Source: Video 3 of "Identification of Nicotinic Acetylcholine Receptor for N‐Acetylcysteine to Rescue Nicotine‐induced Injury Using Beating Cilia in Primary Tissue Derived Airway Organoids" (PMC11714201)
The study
The authors grow airway organoids from surgically resected human bronchial tissue, with motile cilia on the outer surface, and test how cigarette smoke, nicotine and the drug N-acetylcysteine act on them.

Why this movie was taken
It compares organoids exposed to the gaseous phase of cigarette smoke at an air-liquid interface (top row) with healthy controls (bottom row). A cigarette was burned once an hour for 3 h. Label-free bright-field microscopy, 100x oil objective; no fluorescent marker. Each row has four panels labelled 0h, 1h, 2h and 3h, playing side by side, so hours are compared between panels and not along the movie. The methods give 10 s recordings at 1 ms intervals with 50 ms exposure; these values do not fit together, and the playback speed is not stated. The analysis aligned images to the first one to correct for organoid movement; tilted image edges and black corners may come from this, but the paper does not say so for this movie. Scale bar 25 µm.

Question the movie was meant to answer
Does ciliary beating differ between smoke-exposed and control organoids, and between the hourly time points?

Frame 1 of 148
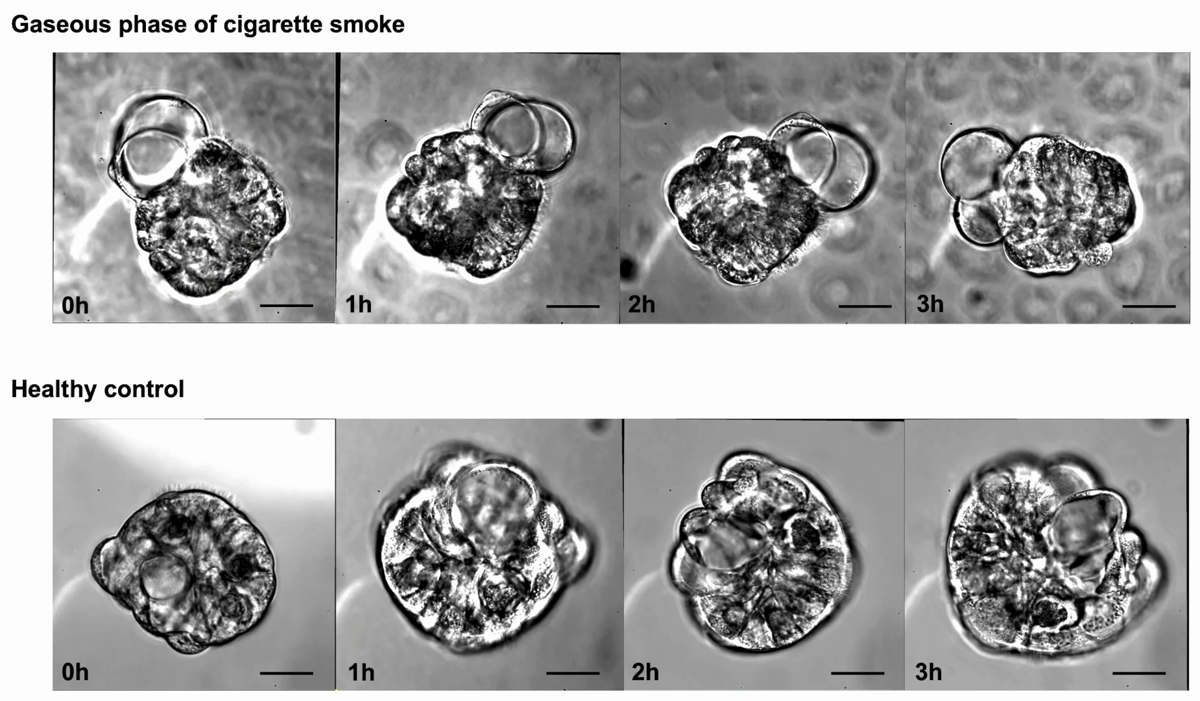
Each organoid is a small ball of human bronchial epithelium turned apical side out, so its multiciliated cells face the medium. In airway epithelium generally, axonemal dyneins burn ATP to slide microtubule doublets and bend each cilium, and the coordinated strokes move mucus; on a free organoid they push fluid and can spin the whole ball. The gas phase of smoke carries reactive aldehydes and oxidants known from other work to impair cilia, so the experiment asks whether hourly exposure alters beating.

At 0h, the organoid in the smoke series carries a fine fringe of cilia along the flank beside its clear, rounded protrusions, and the 0h control has short cilia along its upper margin. Both therefore start with differentiated ciliated cells. The paired protrusions, probably fluid-filled blisters or swollen cells, are already there at 0h, so smoke did not cause them. They recur at later hours in different orientations, suggesting the same organoid has turned between recordings, by ciliary thrust or handling. The controls also contain clear, rounded compartments, and some of their cells radiate from the centre like an epithelium organised around a core.

A single frame shows where cilia are, not whether they beat; differences in visible fringe may partly reflect focus and orientation.

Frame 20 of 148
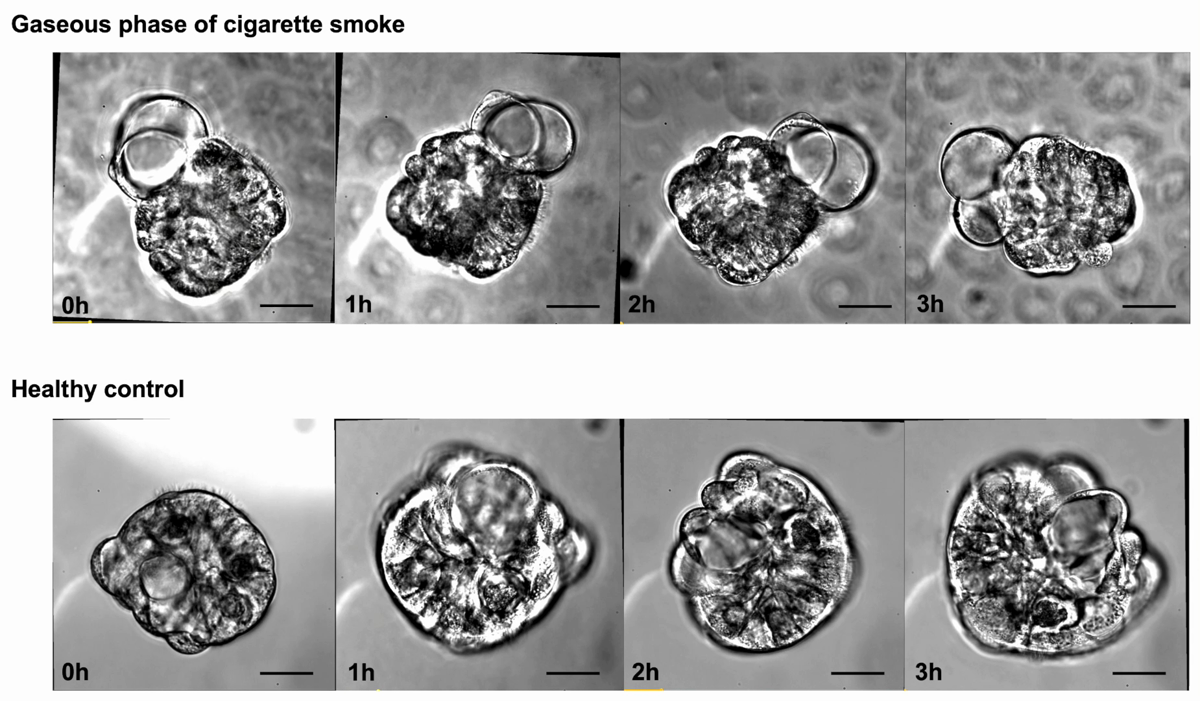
Cilia are beating on the organoids at 0h, 1h and 2h of the smoke series and on all four controls. Their fringes and ciliated patches change from image to image four to more than ten times as strongly as the cells beneath, which hold still, as dynein-driven bending over a fixed epithelium would. At 1h and 2h the moving fringe lies along the flank next to the clear protrusions, with a second, smaller moving patch on the other side.

The 3h smoke-exposed organoid differs. It still carries a short tuft of bristle-like cilia on the shoulder of its cell mass, but the tuft stays frozen, changing no more than the cell bodies. Cilia that stand but do not move have lost force production or its control, rather than having been shed.

The ciliated organoids also turn slowly, probably from the net push of their cilia. If the slanting borders record movement correction, the 0h and 1h smoke-series organoids have rotated by about two degrees and the 0h control by just under one. The 2h organoid stays in place although its cilia beat, so turning does not measure beating.

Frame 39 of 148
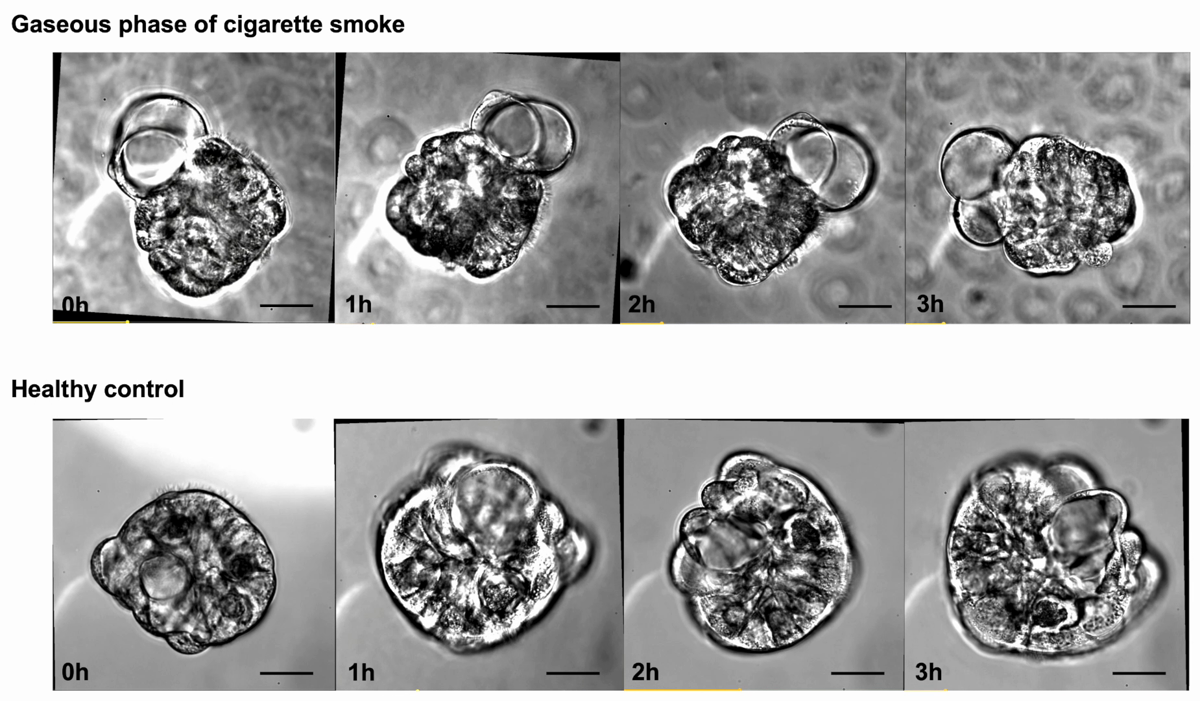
Ciliary beating continues at 0h, 1h and 2h of the smoke series and on every control, while the tuft of the 3h smoke-exposed organoid stays frozen. Two hours of smoke gas have therefore not stopped the cilia in view, but at 3h the visible ones are still. Along the 2h flank the stroke is regular: the same pattern tends to return about every eleven movie frames. At 0h, at 1h and on the controls no such cycle can be followed, so their cilia probably beat faster than these images sample.

The 0h and 1h smoke-series organoids keep turning the same way. If the borders record movement correction, both now tilt by about four degrees. A slow build-up without reversal suits a small, steady torque from unevenly distributed cilia, though residual flow could do the same.

The controls turn too, by about one degree each at 0h, 1h and 3h. The 2h and 3h smoke-exposed organoids do not move at all. At 2h the cilia are visibly working, so that stillness must come from balanced thrust or contact with a surface; at 3h it could also reflect lost thrust.

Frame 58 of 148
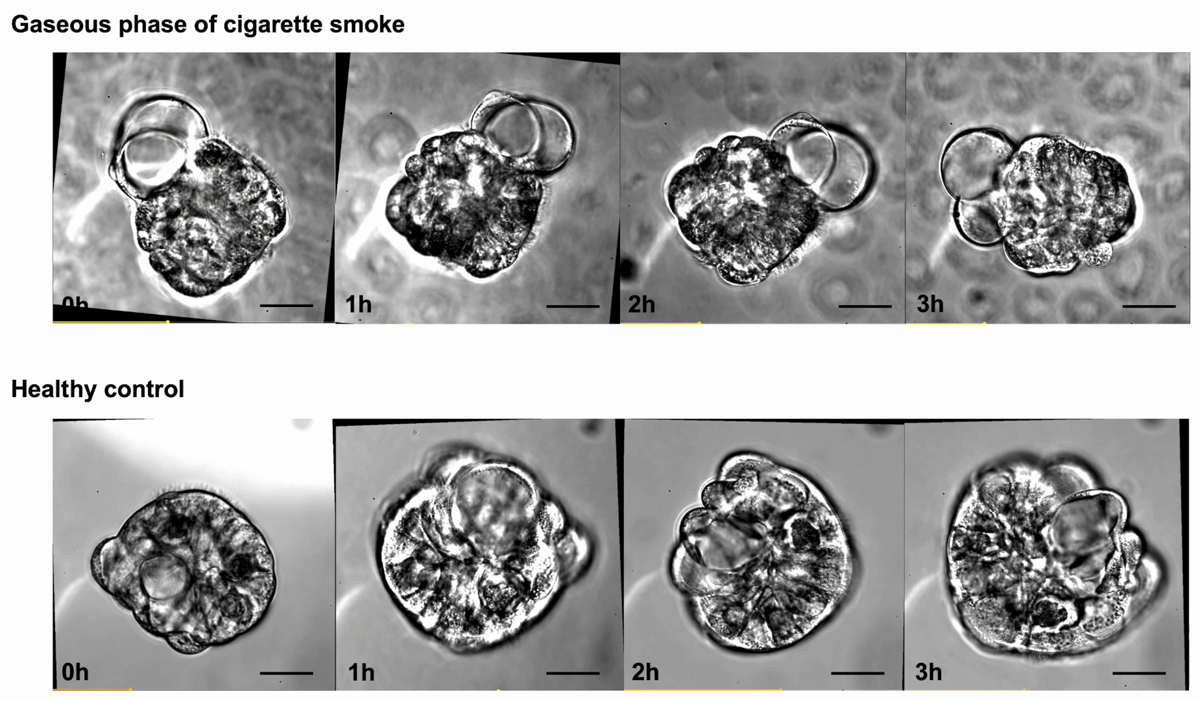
The 0h organoid of the smoke series is still turning steadily, probably because its beating cilia supply a near-constant torque against viscous drag. At this size inertia is negligible, so steady torque gives steady rotation. If the borders record movement correction, its tilt has grown from about three and a half to five and a half degrees, and the 1h organoid has kept pace from four to five and a half. One hour of smoke has not stopped this motion, although weak flow could contribute. The 0h and 1h controls have each turned about two degrees.

Along the 1h and 2h smoke-exposed flanks the cilia keep beating over still cells, as they do on the controls. The 2h organoid beats in place, while the 3h one neither turns nor moves its visible tuft. Its cilia and cell outlines stay as sharp as before, so the tuft is not merely blurred. Immotile cilia on an intact-looking margin suggest that motor function fails before the cilia are lost.

Cell bodies and clear protrusions keep their shape, with no sign of cell loss or swelling.

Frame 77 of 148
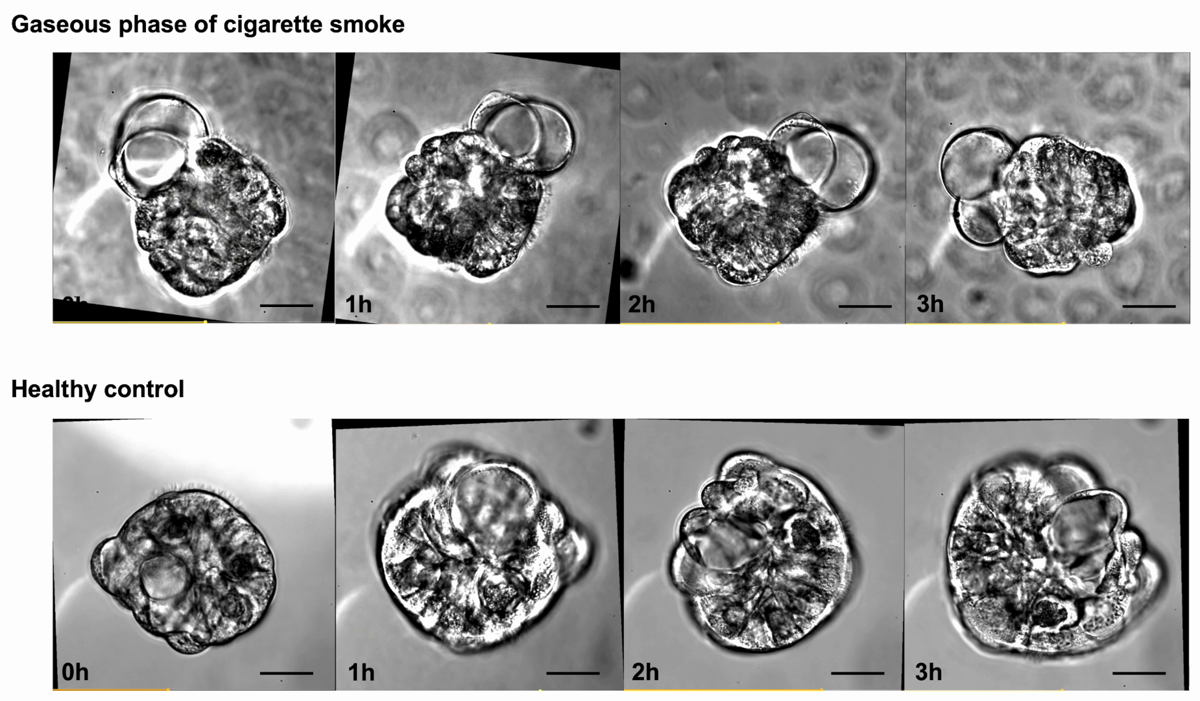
Cilia on the 2h smoke-exposed organoid are sweeping through a repeating stroke. Along the flank beside the clear protrusions the tips lean and recover while the cells beneath stay fixed, and the pattern tends to return after about eleven movie frames. On the 1h organoid and the controls the ciliated zones also change with each new image, but without a cycle that can be followed, as expected of faster beating seen too seldom. If the panels play at one rate, beating at 2h is probably slower. An undersampled fast beat can look slow, so this is not certain.

At 3h the tuft on the shoulder of the cell mass remains motionless.

The 0h and 1h organoids keep turning together. If the slanting borders record movement correction, both have gone from about five and a half to seven and a half degrees. One hour of smoke has neither stopped nor visibly slowed this motion; flow remains an alternative. The controls have turned between one and two and a half degrees, but the 2h and 3h smoke-exposed organoids not at all.

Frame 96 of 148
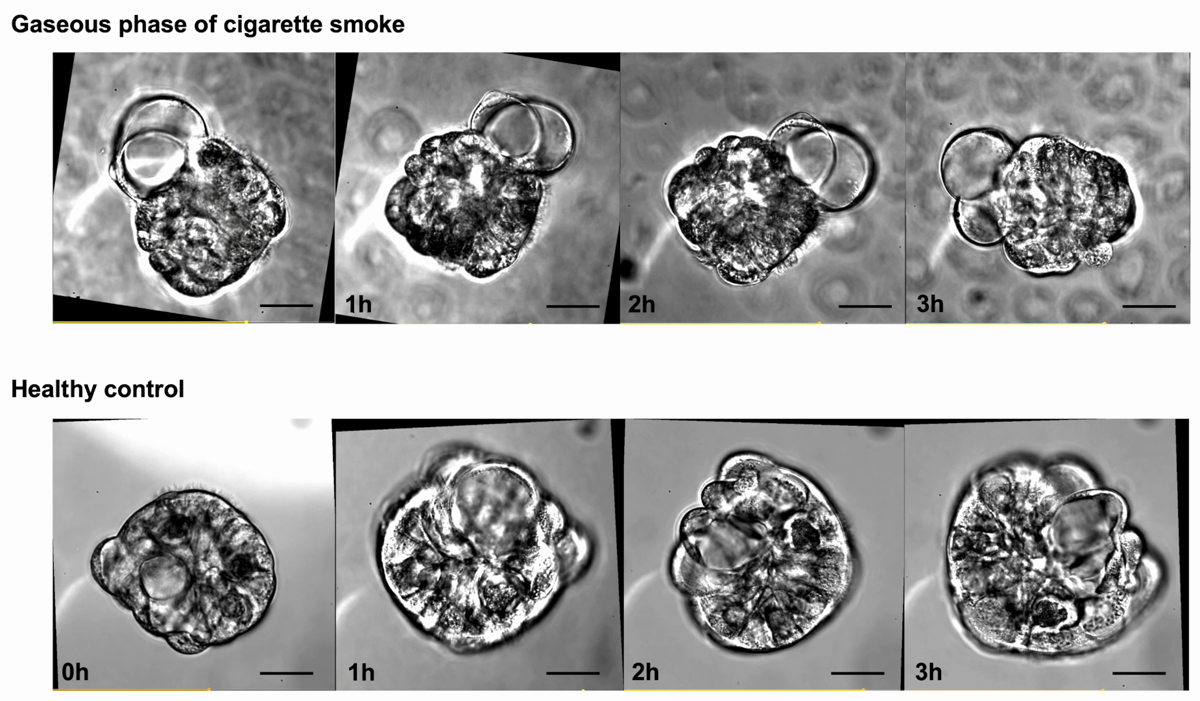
The 0h and 1h organoids of the smoke series keep turning in the same direction, still consistent with uneven ciliary thrust balanced by viscous drag. If the slanting borders record movement correction, they now tilt by close to nine degrees each. One hour of smoke has neither stopped nor clearly changed this rotation, although weak flow could contribute. At 0h the outline stays the same after alignment, but the bright band inside a clear protrusion and the dark cell beside it gradually change, so the organoid is probably also rolling slightly out of the plane, or the focus is drifting.

The controls have reached about two to three degrees. The 2h smoke-exposed organoid stays in place although its flank cilia beat, so low rotation does not mean impaired cilia. Beating itself separates the organoids better: fringes are active at 0h, 1h and 2h of smoke and on all controls, while the 3h tuft is motionless.

Cell bodies and clear protrusions hold their outline, with no visible shedding or swelling.

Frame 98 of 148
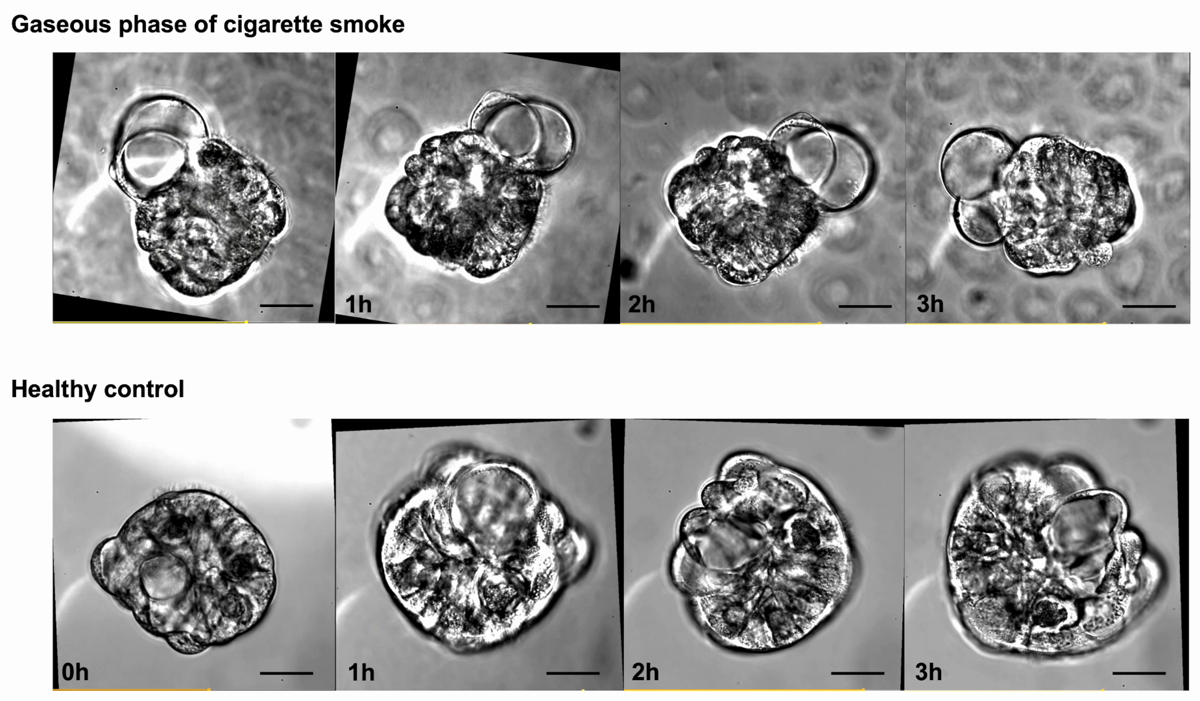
Cilia beat on the 0h organoid of the smoke series while the organoid itself holds its place. Over these two frames tufts along its flank, and in the notch lower on the same side, swing to a new posture: a cluster near the end of the fringe splays outward and the notch tuft stands up as separate bristles. The cells beneath stay fixed. Dynein-driven bending moves the tips by micrometres without moving the cell, and the change in the fringe is about ten times that in the cell bodies, well beyond flicker. Two images cannot give the direction or frequency of the stroke.

The 2h smoke-exposed flank and the 0h and 1h controls show the same contrast of moving fringe over still cells. The 1h organoid and the 2h and 3h controls show no new image here, so their stillness says nothing. The tuft at 3h of smoke remains unchanged.

The turn over so short an interval is at most a few tenths of a degree, as expected of slow rotation against viscous drag.

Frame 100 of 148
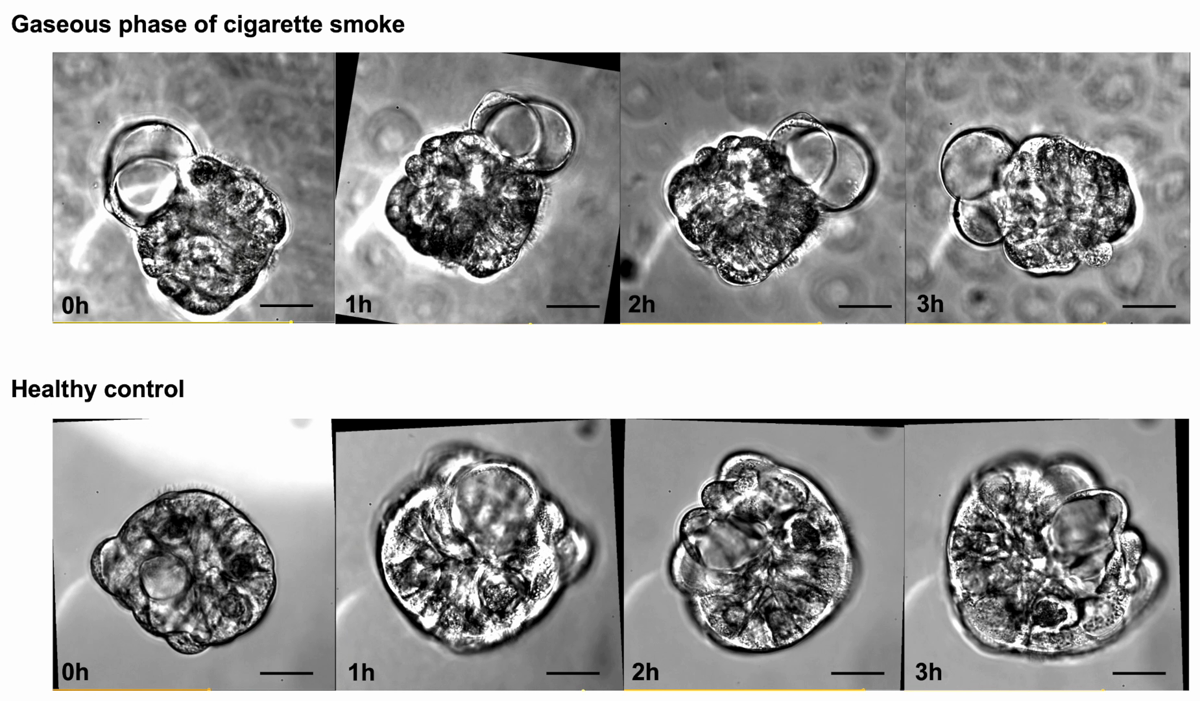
The pre-exposure (0h) organoid of the smoke series did not swing round in this instant. Its pose changes in a single step while its slanted borders become square, so the movement correction has probably dropped out or the playback has been cut.

The step strengthens the rotation reading. Without the correction, the clear protrusions and the cell mass sit about nine degrees anticlockwise of their aligned pose, matching the clockwise border tilt just lost. The organoid had therefore probably turned anticlockwise in the medium and drifted about eight micrometres, as uneven ciliary thrust would do, though residual flow remains possible.

Cilia still fringe its flank, and its cells and protrusions keep their outline, so the epithelium moved as one solid body. The fringes at 1h and 2h of smoke and the ciliated patches of the controls keep changing over steadier cells, so their cilia are beating. The tuft at 3h of smoke stays still.

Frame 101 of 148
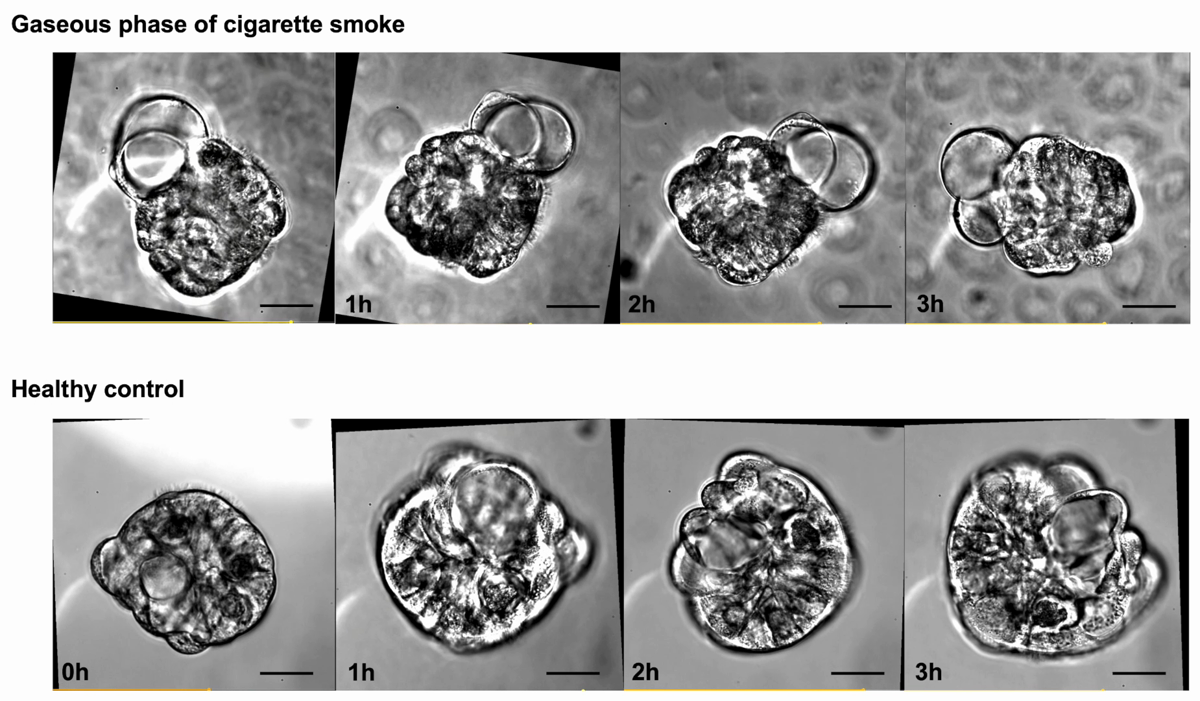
The 0h organoid of the smoke series did nothing new as a whole. Its epithelium and clear protrusions return to their aligned pose and the slanted borders come back. The whole image turned as a rigid sheet, so frame 100 was probably a brief lapse in movement correction, and the playback cut I also offered is now unlikely.

The pair of frames helps, because it probably shows nearly the same recorded moment with and without correction. They differ by about nine degrees, so the organoid has probably turned that far anticlockwise since its recording began. Uneven ciliary thrust remains a plausible cause, and residual flow a rival.

Cilia still line its flank, but the realignment hides any stroke there. Beating shows elsewhere even in this one frame: the 2h smoke-exposed flank and the ciliated patches of all four controls change over still cells, while the 3h tuft does not. The 1h panel repeats its image.

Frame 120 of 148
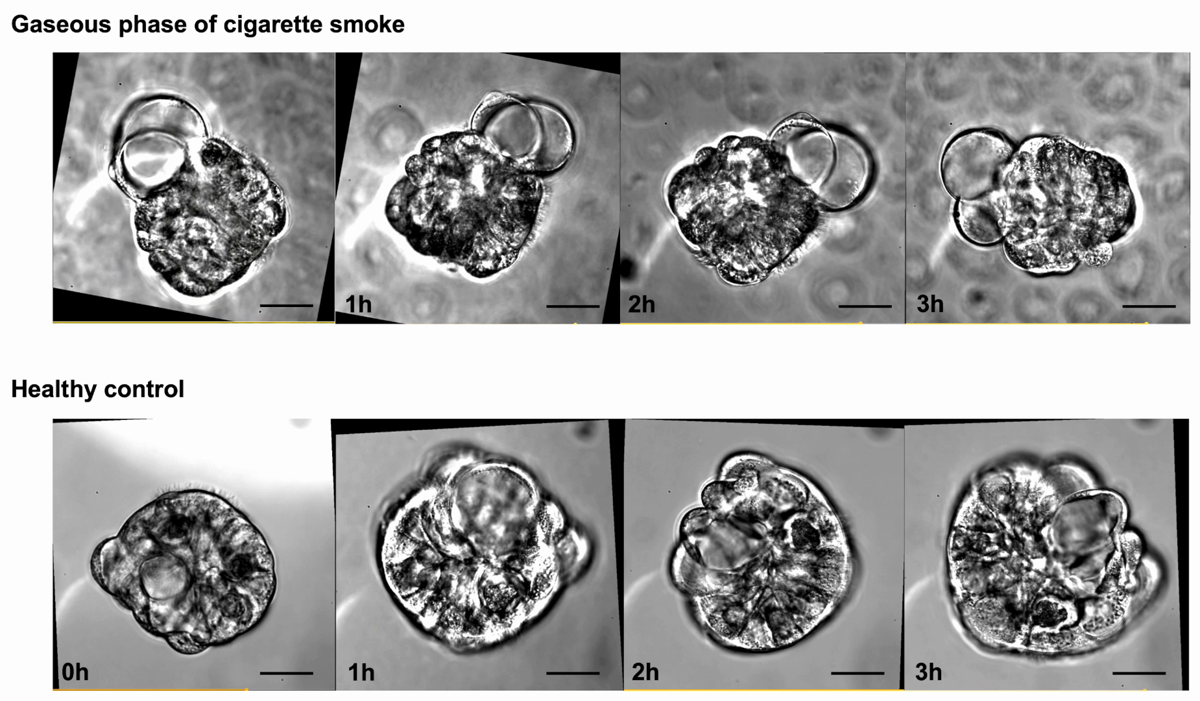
The 0h and 1h organoids of the smoke series keep turning as rigid bodies, still in the same direction. If the slanting borders record the movement correction, each gains a little over one degree, to about ten and a half. The absence of reversal or recoil still fits uneven ciliary thrust against viscous drag. It argues against elastic anchoring, but not against weak flow.

The controls reach about two to three degrees, while the 2h and 3h smoke-exposed organoids stay in place. At 2h the cilia nonetheless beat, and along the flank beside the clear protrusions their pattern again tends to return about every eleven movie frames. That regular cycle is absent at 1h and on the controls, whose ciliated zones change with each new image without a traceable repeat, so beating at 2h may be slower.

At 3h the tuft on the cell mass is still present and still motionless. Cilia therefore remain after three exposures, but those in view no longer beat. Cell bodies and clear protrusions keep their shape.

